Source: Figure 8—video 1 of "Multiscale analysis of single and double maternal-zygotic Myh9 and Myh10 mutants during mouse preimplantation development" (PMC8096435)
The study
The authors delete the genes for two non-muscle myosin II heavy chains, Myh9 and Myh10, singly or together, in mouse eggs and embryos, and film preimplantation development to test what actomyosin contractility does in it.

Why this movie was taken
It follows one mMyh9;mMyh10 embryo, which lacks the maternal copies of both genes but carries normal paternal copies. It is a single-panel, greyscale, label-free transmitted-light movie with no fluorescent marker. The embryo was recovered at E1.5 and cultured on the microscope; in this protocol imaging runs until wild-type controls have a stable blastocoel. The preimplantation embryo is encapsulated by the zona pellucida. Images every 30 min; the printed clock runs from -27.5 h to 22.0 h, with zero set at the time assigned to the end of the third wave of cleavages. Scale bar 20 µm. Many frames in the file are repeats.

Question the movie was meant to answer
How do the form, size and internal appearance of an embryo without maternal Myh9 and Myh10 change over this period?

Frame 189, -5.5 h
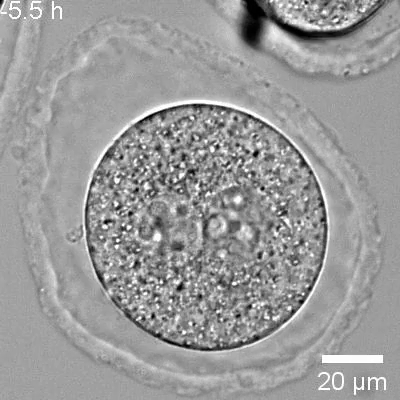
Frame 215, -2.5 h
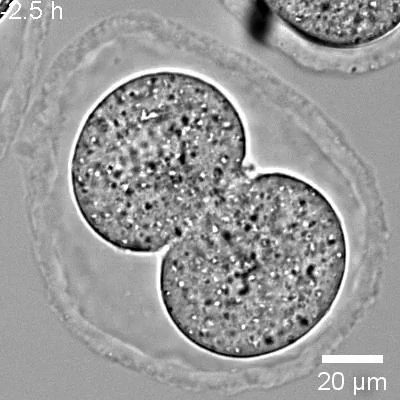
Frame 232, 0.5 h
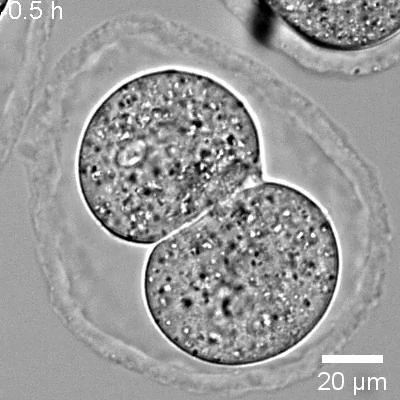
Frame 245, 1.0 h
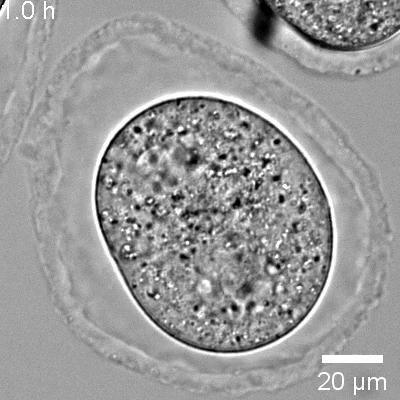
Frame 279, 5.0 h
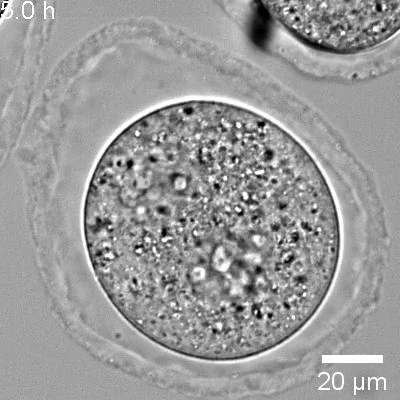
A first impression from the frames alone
A division that looks complete holds for about 2.5 h, then is lost within 30 min. Seen: a deep symmetric furrow at -2.5 h becomes a continuous boundary from -2.0 h to 0.5 h, then vanishes by 1.0 h and leaves one smooth oval cell. The first division's notch, by contrast, regressed within about half an hour. Clear bodies, probably reforming nuclei, become distinct in both halves just before the collapse. Inference: ingression and securing of the furrow may be separate steps with different myosin needs. The boundary may fail at interphase entry, when midbody anchoring or abscission should take over. An unsevered bridge outside this plane is the simplest explanation. Fusion of two separated cells is also possible.

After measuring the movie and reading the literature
Late undoing of a nearly finished embryo division
In one mouse embryo lacking the mother's supply of two myosins, the cell looked split in two for about three hours and then became one cell again within half an hour; why is untested, but a last connection that was never cut is the simplest guess.

This is one event in one embryo; its cause is untested. The file holds one focal plane and no membrane or midbody marker, so separation, bridge and wide neck cannot be told apart directly.

The embryo lacks maternal Myh9 and Myh10 and begins as one cell with two clusters of clear bodies, probably nuclear. After mitosis near -3.5 h it furrows from both sides. At -2.5 h the furrow is deep but cytoplasm is still open between the notches. From -2.0 to 0.5 h, six distinct images show a boundary across the focal plane; at 1.0 h there is one smooth oval cell. A ridge measurement gives 48-60 grey levels in those six images and about 18-22 before and after, the level found elsewhere in the cytoplasm. The observation is real: a hold of 2.5-3.5 h and a loss within one sampling interval.

It is not a turned embryo: area, axis and positions of the clear bodies fit two lobes becoming one cell. Two details need correcting. The first attempt left only a shallow, one-sided notch for 0.5-1.5 h, so it is not a matched comparison. Clear bodies in the upper half were distinct by -1.0 h, so the collapse is not tightly tied to nuclear reformation.

The likeliest cause is ordinary: cytokinesis went far but a connection was never severed, and it reopened. Three planes 10 um apart were taken and one is shown, so such a link could be missed. The notches widened from 46.6 to 55.1 um before the collapse, which fits slow relaxation, normal contact growth, or a furrow never close to closure. Fusion of separated sisters and a wide hidden neck both remain possible.

The long hold does not clearly repeat. Of five clearly failed furrows seen, only this one held for 2.5 h or more. An mzMyh9 furrow is deep at 4.0 h and gone at 4.5 h; a double mutant's first furrow is gone about an hour after its deepest point. Some boundaries in sister embryos last many hours; one fades ambiguously. Different myosin needs for ingression and securing are therefore a suggestion only.

The paper states that this embryo fails all successive cleavages and that attempts fail, but the passages read do not describe the held boundary or its loss. Reverse cleavage in human embryos is recognised, and bridge maturation after ingression is an established step (abstracts). What is left as new is the timing in one embryo. The next step is to look at the other planes in the deposited data and to score hold times across the 53 embryos.

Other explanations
1. Fusion of two fully separated sister cells (about 12%). For: apparent full boundary for at least 2.5 h; loss within one interval is compatible with the ~30 min the Methods give for virus-induced fusion. Against: no fusogen; some boundaries in sister mutant embryos hold many hours. Not excluded.
2. A wide open neck above or below the plane throughout, so the boundary was a deep fold (about 12%). For: one plane shown; small gaps and widening notches. Against: the two-lobed shape changed little for 2.5 h, whereas 4 of 4 other failed furrows were gone within about 1.5 h. That a wide neck must round up fast is inference. Not excluded.
3. Rotation, focus change or spliced frames (about 1%). Against: stable axis and sizes, same zona and neighbour, clear bodies in place, one new image every 0.5 h.

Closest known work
Nearest opened: PMC8096435 (source): same embryo, failure stated; the held boundary and its sudden loss are not described in what I read. That timing is all that is left as new.
PMC9356443 (opened, passages): 'reverse cleavage' in human IVF embryos, given there as blastomere fusion and failed cytokinesis, is a recognised time-lapse pattern. Same: apparent cells returning to one. Differs: human, no myosin mutation; no hold time in the passages read.
PMC3089780 (opened, passages): antibody cross-linking of furrow lipid rafts disturbs mouse cleavage; no late collapse in the passages returned.
PMC3672163, PMC5691081 (abstracts only): furrow stability in cultured cells depends on MKlp2, myosin II and Aurora B, or on beta-actin.
PMC3909275, PMC8600141 (abstracts only): anillin and septin stages of the bridge after ingression, so ingression and bridge maturation are already known as separate steps.
Taneja 2020 (cited by the source) was not opened.

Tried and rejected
Rotation, focus and splicing artefacts: rejected by size, axis and position continuity. Collapse tied exactly to nuclear reformation: not supported. Groove width as a way to tell a reopening bridge from adhesion: it widens slowly, which both predict. Fading boundary in Fig 5 video 1 left as a repeat: set aside as ambiguous. Undivided frames served as negative control for the ridge line. Measurements against the preferred reading: the boundary spans 91-100% of the line with no visible bridge, and 0 clear repeats. Measurements against near-closure: the notches widen from -2.0 h onward and never narrow further.

